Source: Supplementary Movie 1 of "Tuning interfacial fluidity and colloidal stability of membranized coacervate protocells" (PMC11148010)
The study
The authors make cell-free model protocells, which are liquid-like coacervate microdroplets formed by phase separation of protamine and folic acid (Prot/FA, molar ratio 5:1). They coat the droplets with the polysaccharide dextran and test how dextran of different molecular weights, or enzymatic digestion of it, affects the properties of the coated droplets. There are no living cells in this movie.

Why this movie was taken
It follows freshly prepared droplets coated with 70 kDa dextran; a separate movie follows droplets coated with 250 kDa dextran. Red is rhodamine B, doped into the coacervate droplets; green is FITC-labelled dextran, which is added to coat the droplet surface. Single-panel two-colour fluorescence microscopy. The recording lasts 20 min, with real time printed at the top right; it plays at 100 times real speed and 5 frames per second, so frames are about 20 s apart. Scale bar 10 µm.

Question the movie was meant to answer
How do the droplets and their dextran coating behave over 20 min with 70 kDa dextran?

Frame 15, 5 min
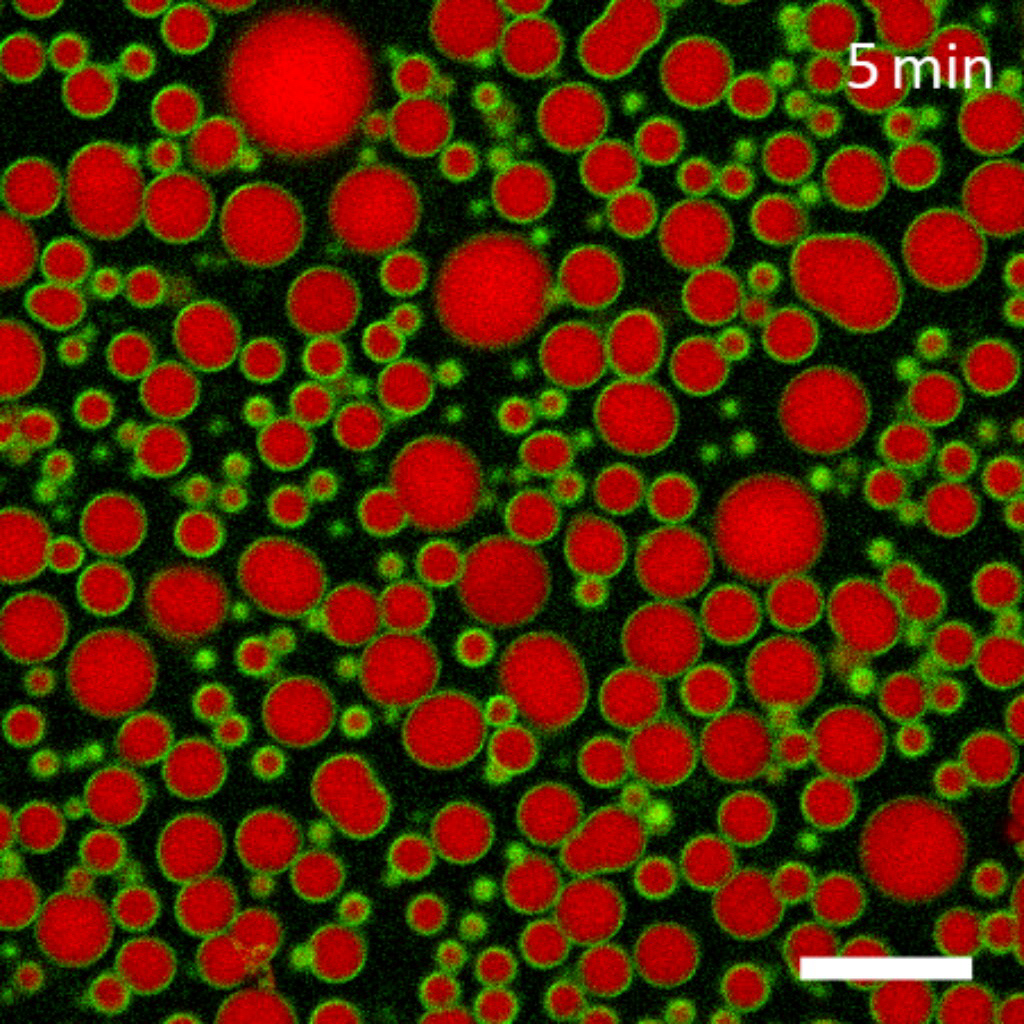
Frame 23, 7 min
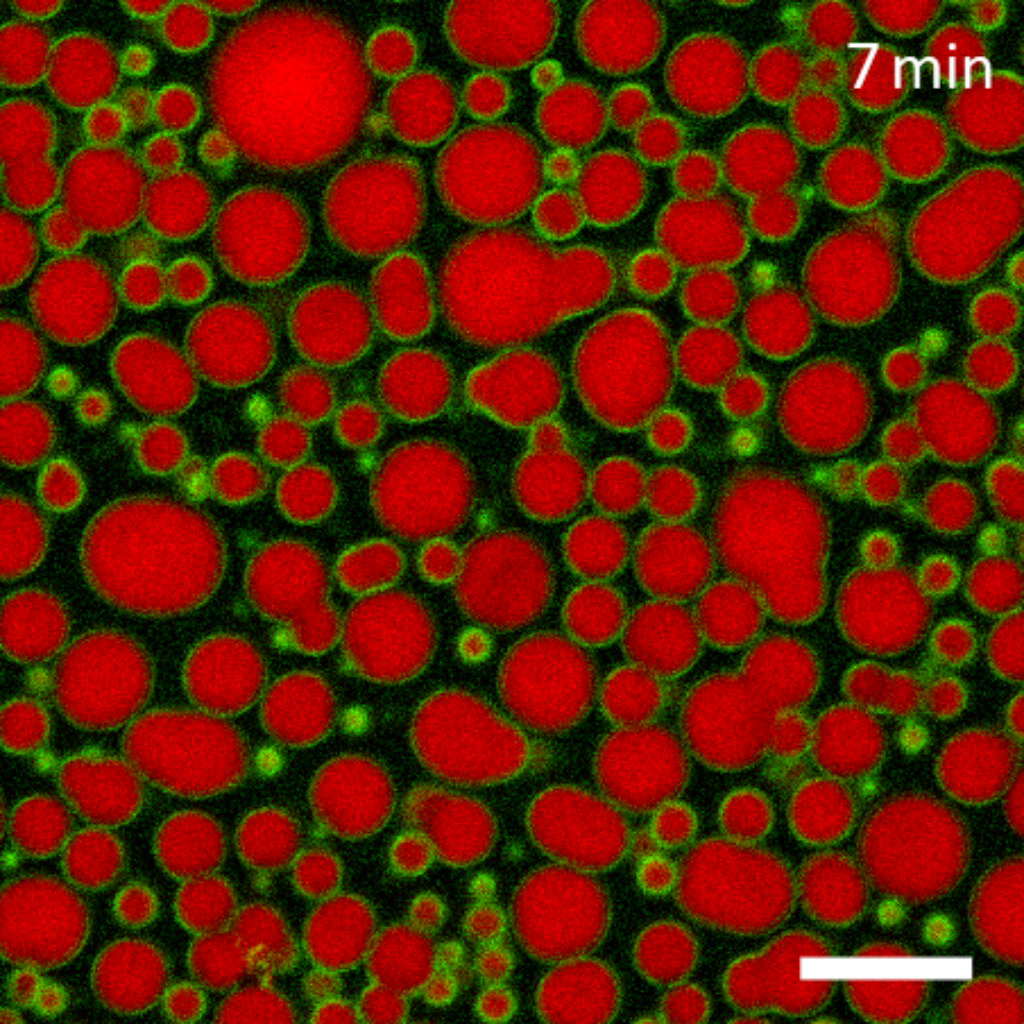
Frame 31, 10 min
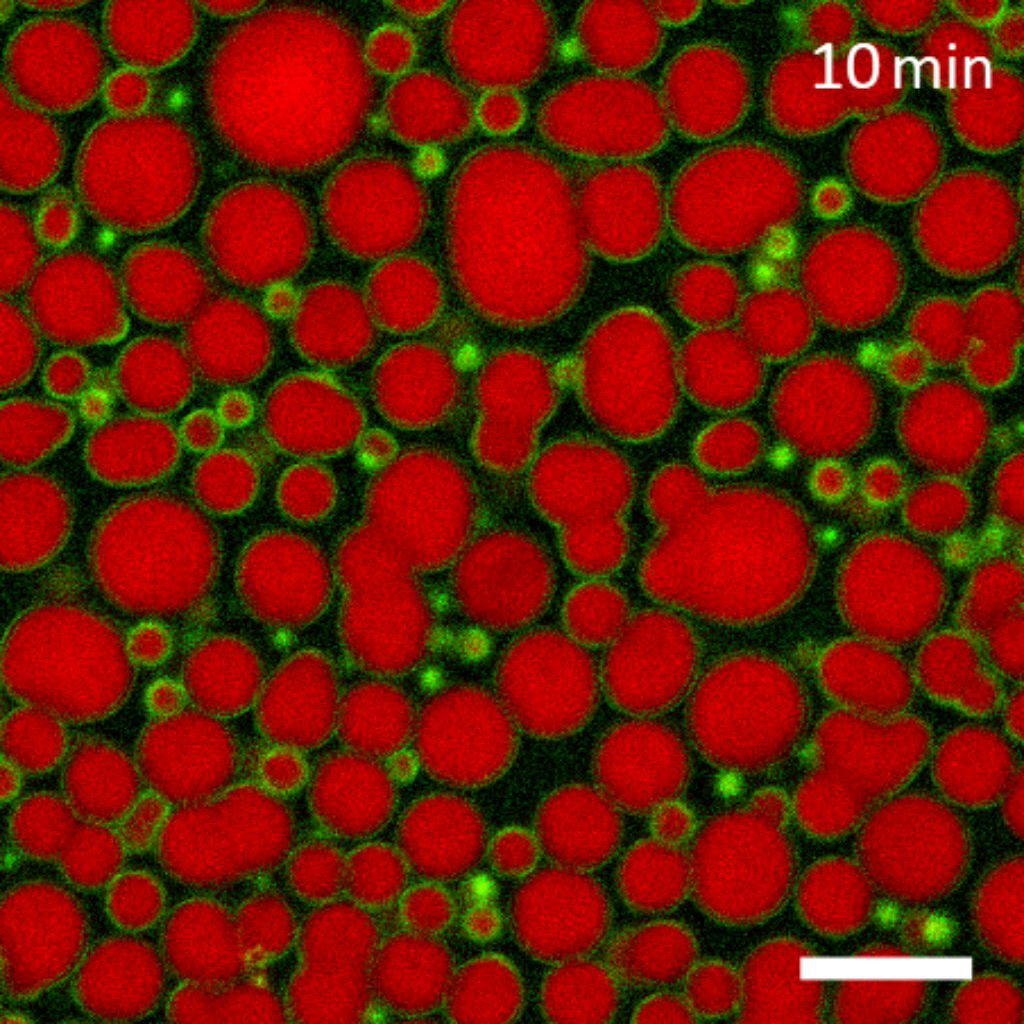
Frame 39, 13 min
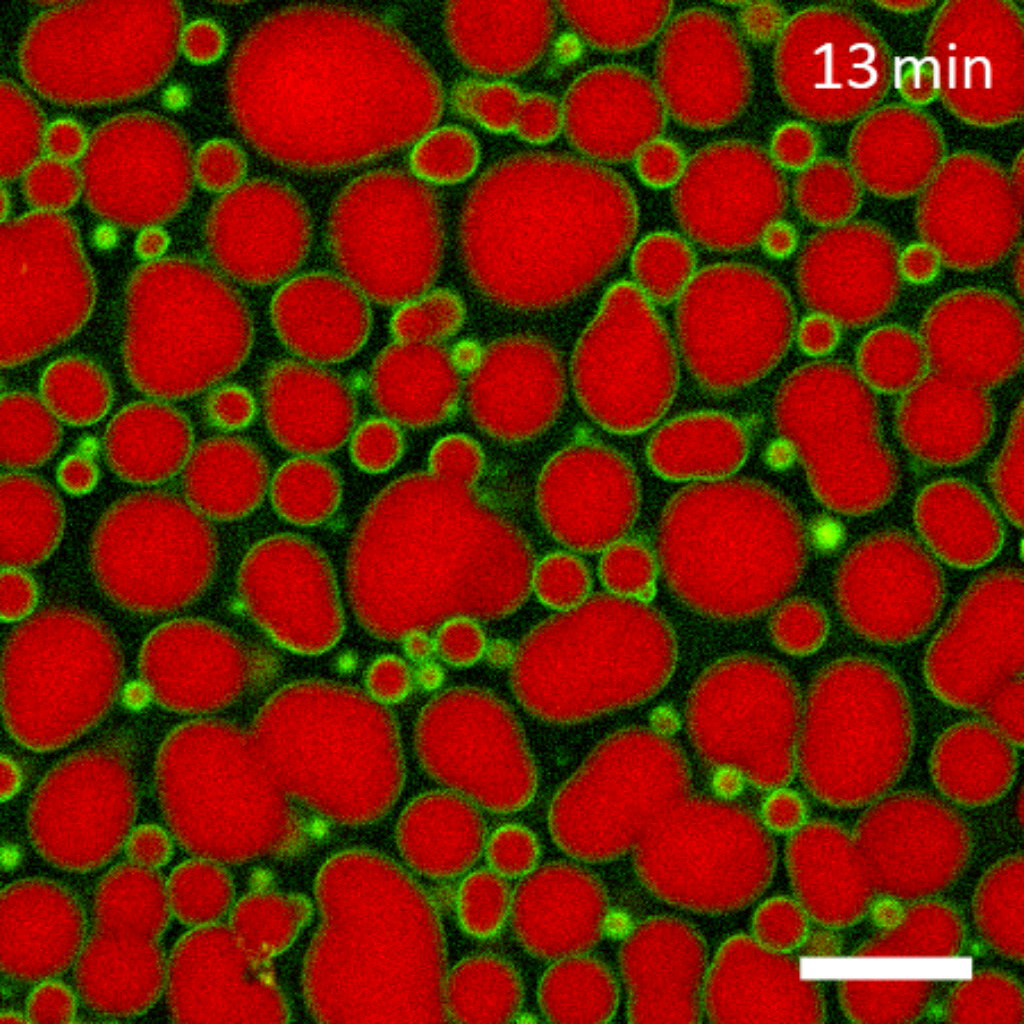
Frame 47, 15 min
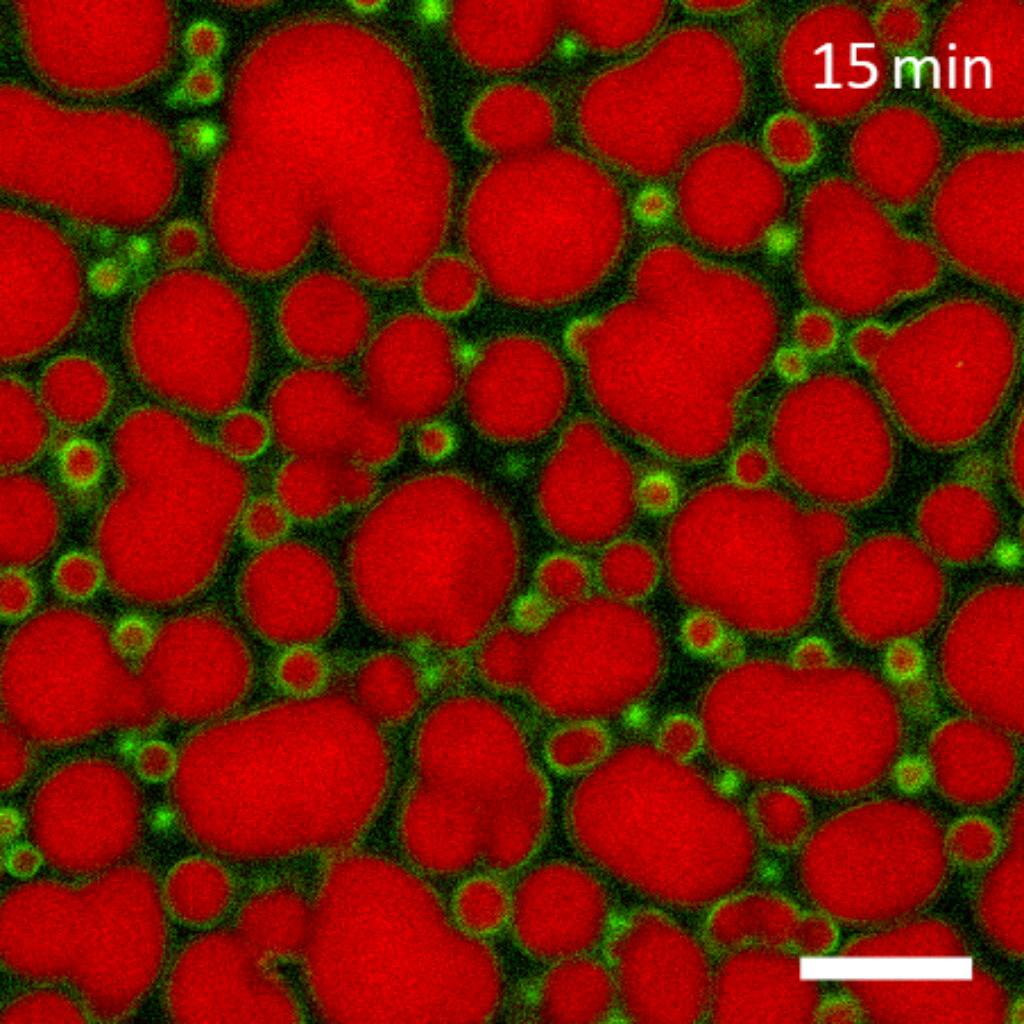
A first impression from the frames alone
Fused droplets relax more slowly with age at fixed size, while new fusion continues. Seen and measured in the notes: 3–4 µm bodies lose elongation with an e-fold time of about 15 s at 5 min and about 2 min at 20 min, yet new necks keep opening. Established: for a simple viscous droplet the time scales as viscosity × size / tension, so a change at fixed size means that viscosity, tension or interfacial mechanics has changed, or that the boundary conditions have. Inference: dextran compressed by area loss, core ageing or wall spreading could each do it. Each makes a different prediction: coat compression should follow the number of fusions a droplet has undergone, ageing should follow the clock, and spreading should follow time on the floor.

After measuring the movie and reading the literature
Merged coated droplets round up ever more slowly
In one 20-minute movie, dextran-coated droplets keep merging, but merged droplets of similar size take roughly ten times longer to become round late on, and the slowing tracks time since the recording began better than how often a droplet merged or how long it sat on the glass; the cause is untested.

What is missing comes first: this is one movie of one preparation, with no uncoated control, no suspended pairs and no measurement of core viscosity against age. The slowing is seen; its cause is not tested.

When two liquid droplets merge, surface tension pulls the joined body round, and for a given size the time this takes tells how easily material and skin flow. I followed isolated, convex bodies of stable area and measured how fast elongation decayed. Compared with bodies of like size before frame 22, 53 of 53 tracks at frames 22-39 and 11 of 12 at frames 40-61 relaxed more slowly (R below 3.4 um). The fast late exception is a one-frame shift of a round body; another fast pair is a tiny droplet. Scaled to 2 um radius, the e-fold time rises from 17 to 208 s, falling in rate e-fold every 5.5 min, alike in all four halves of the field. Early times are shorter than the 20 s frame interval, so 'tenfold' is approximate. Admitting concave outlines reverses the trend; the early ones I pictured are touching droplets that have not fused. Merging continues.

The reader's three causes predict different things. In a joint model, clock time carries the effect, while fusion count, floor residence and crowding do not; simulations show floor or fusion effects would have been found. After removing doubtful lineages, fusion count leans slightly negative (-0.16, interval -0.32 to 0.02) beside a clock term of -0.91, so a small share for coat compression is open. Droplets are stuck to the glass from the start and do not lose mobility, but the largest bodies nearly stop after frame 50, where pinning may contribute.

What remains is something shared by the sample. Core ageing is my preferred reading, at about 40%. Shapes stay angular during dextran digestion, which favours it; core fluorescence does not rise, and undated images show round droplets where no coat is visible and irregular ones with 40k and 70k dextran, which favours the coat. Other 70k images are round. Stiffening of the coat with time, evaporation and light-driven cross-linking also follow the clock and cannot be separated.

The source paper reports fusion and diameter only. Slower relaxation of ageing condensates is known; the nearest paper opened is PMC8514506. New is the minute-scale case in these coated droplets and its tie to clock rather than history. Fresh fields imaged once each at set ages, with and without dextran, would decide.

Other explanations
1. Clock-driven change of the coat itself (dextran consolidating or stiffening): about 22%. Fits the clock and Supp. Fig. 5; near-steady rims oppose more dextran but not a stiffer layer. Untested.

2. Chamber or imaging effects on the clock (evaporation, pH or salt drift, light-driven cross-linking): about 20%. Same prediction; not separable here.

3. Coat compressed by area lost in fusion: about 8% as main cause. Predicts dependence on fusion count and brighter rims. Fusion count is null in the full set, slightly negative after filtering (-0.16 [-0.32,0.02]); small rims up 9-15% by age, large merged bodies dimmer. Lineage is imperfect.

4. Spreading or pinning that grows with each droplet's floor time: about 6%. No residence effect; droplets are stuck from the first minutes with no later fall in mobility (median step about 0.02 um per 20 s). Pinning may add to near-arrest of the largest bodies.

5. Measurement artefact: about 4%. Size, threshold, field halves and shuffle leave the effect; concave outlines reverse it, for which touching pairs are the pictured reason.

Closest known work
Nearest opened: PMC8514506. Fusion governed by shear relaxation in four droplet types, and it cites Jawerth 2020: PGL-3 relaxation time from <10 ms to 11 min over 45 h. Same kind of ageing; differs in chemistry, no coat, hours not minutes. Jawerth 2020 itself was not read.

PMC8924231 (opened): simulations of maturation competing with coalescence giving aspherical bodies. Same idea; no experiment on this system.

PMC9156751 (opened): Dhh1/RNA droplets, arrest linked to longer fusion time, ageing over 5 days.

PMC12490016 (opened): protamine with DNA or heparin, viscoelastic; slower fusion with glycosaminoglycans; no ageing series in passages read.

PMC13183982 (opened): UV cross-linking slows relaxation of DNA droplets; supports the light rival.

PMC11063173 (opened): DNA coacervate fusion and wetting; no age-dependent relaxation in passages read.

Left as new: minute-scale slowing in dextran-coated protamine/folate droplets, and its tie to clock rather than droplet history. Ten searches found no report of it.

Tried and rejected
- Fusion count, floor residence, crowding as main drivers: null or small, with a simulated power check.
- Lineage filter: fusion term moves to -0.16 [-0.32,0.02]; clock unchanged.
- Concave outlines: sign reverses; early ones pictured are touching unfused pairs. Concave bodies with frac D1/D0>0.9 are also common late (0.57), so this class is uninformative.
- Coat and core brightness with age: no clear compression or densification; gain and focus vary.
- Fast late exceptions: inspected, not fusions that relax quickly.
- A check returned no output; repeated as a check.
- Movie 3 pocket before 470 s could not be followed because the bright phase was connected.
- Rates before 3 min: 3 pairs, unusable.

